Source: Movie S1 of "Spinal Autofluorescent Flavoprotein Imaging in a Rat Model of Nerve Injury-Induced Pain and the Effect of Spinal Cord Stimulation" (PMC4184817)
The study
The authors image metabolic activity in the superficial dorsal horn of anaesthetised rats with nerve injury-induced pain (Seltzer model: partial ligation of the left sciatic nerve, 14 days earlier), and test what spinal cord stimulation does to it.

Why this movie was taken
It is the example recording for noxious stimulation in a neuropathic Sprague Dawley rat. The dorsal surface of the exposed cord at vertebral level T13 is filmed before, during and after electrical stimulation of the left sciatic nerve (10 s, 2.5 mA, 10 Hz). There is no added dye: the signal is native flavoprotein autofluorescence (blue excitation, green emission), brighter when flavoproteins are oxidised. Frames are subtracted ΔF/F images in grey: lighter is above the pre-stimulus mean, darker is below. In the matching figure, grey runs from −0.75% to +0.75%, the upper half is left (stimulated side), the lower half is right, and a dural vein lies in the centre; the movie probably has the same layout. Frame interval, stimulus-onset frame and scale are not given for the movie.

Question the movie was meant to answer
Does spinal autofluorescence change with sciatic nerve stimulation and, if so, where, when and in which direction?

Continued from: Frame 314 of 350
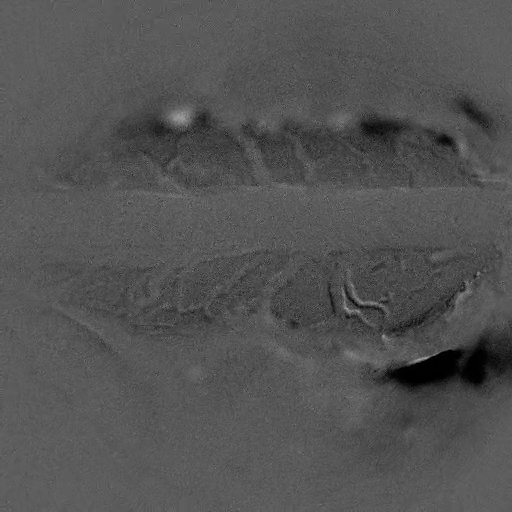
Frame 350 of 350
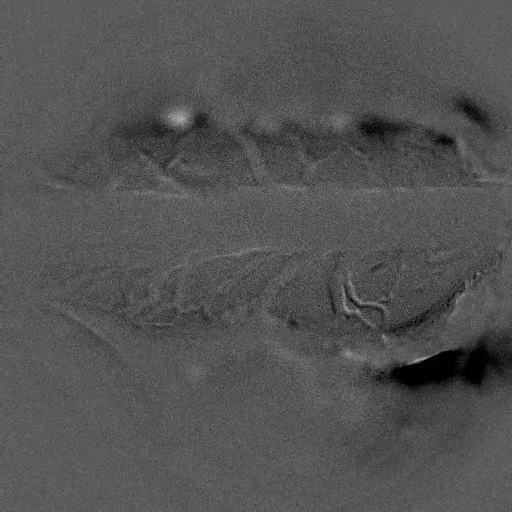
The superficial dorsal horn ends the recording without a visible one-sided flavoprotein response. The tissue is recovering a little on both sides: the darkening eases on the left and somewhat more on the right, but neither regains its pre-stimulus level. Bleaching under continued illumination would not be expected to reverse, so a rise in blood volume that is now falling, a slow change in cord height, or gradual flavin re-oxidation must contribute. The side difference lies mostly in the dark lateral margin of the left and cannot be assigned to sciatic drive.

The cord does not return to its starting shape. The right midline border turns lighter again along part of its length, and the left border is light along much of its length, so the easing I proposed earlier did not last; a narrower vein or slow settling remains possible. The fast cycle is back to about 5.5 frames, as at baseline. The Y-shaped junction on the left remains visible in many of these frames, supporting a branching surface vessel. On the right, pale strips and the dark line beside the curved lines now coexist, so my claim that they simply alternate was too strong.

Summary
Sciatic afferents excite superficial dorsal horn neurons mainly on their own side. The ATP cost of that firing should speed mitochondrial electron transport, oxidise flavoproteins and brighten the tissue. No brightening confined to the left appeared, but the cord did change on both sides. The field averages flat over frames 1–50, which are therefore probably the pre-stimulus reference, so stimulation probably began near frame 51. Both sides were already darkening slowly by then, and the cord rocked about every 5.5 frames, moving to both sides of its average position. From about frame 65 the outline changed: light borders flanked the midline, lateral margins darkened, and tissue or fluid shifted on the presumed right. The tissue beside the midline stopped darkening by about frame 90, then lightened equally on left and right, jumped in one frame at 138, peaked near 138–140 and again, lower, near 172. It then fell below the surrounding field, was darkest near frame 300, and partly recovered by 350.

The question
The movie answers this only partly. Autofluorescence rises and then falls after the probable onset, and both changes are largest in the cord tissue. Direction and approximate timing in frames are therefore visible, but the side is not: medial left and right rise and fall together, whereas in mice hindpaw vibration brightens the same-sided horn at T13 within a second (PMC4499883). The sides differed by about one grey level around frames 56–66, no more than their drift during the reference period. The jump at 138 is equal on the two sides, includes the vein and reaches beyond the cord, so part of the brightening probably has a non-neural source. Movie S2, with innocuous palpation, also averages flat over its first 50 frames and also ends with both sides darker than the surrounding field, so the late darkening is not specific to noxious input. Where neurons responded remains unresolved. The small light spot at the left lateral border, dark before about frame 100, is too focal and persistent to be a 10 s dorsal horn response.

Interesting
First, the medial cord brightens on both sides between about frames 90 and 140. Two-sided oxidation, less tissue blood, a change in cord height or illumination could each do this. I am confident of the two-sided rise, unsure of its cause. Haemoglobin-isosbestic reflectance, a steady reference target in the field and unstimulated recordings would help separate them.

Second, the cord's fast cycle lengthens from about 5.5 frames at baseline to about 6.1 near frames 100–175, then returns to 5.5. Its presence before the stimulus excludes an evoked twitch as the source. Breathing, slowing and recovering, is likely; an undersampled pulse is the alternative. My confidence in the change is fairly high, in its cause low. Simultaneous respiration and ECG recordings would decide.

Third, tissue darkens strongly from about frame 226 to 300 while the midline vein dims only about as much as the outer field and some crossing strips, at least one probably a branching surface vessel, stay pale. The partial recovery argues against bleaching alone. Microvascular blood volume or flavin re-reduction could contribute, and flavoprotein inhibition with diphenyleneiodonium would test the second.

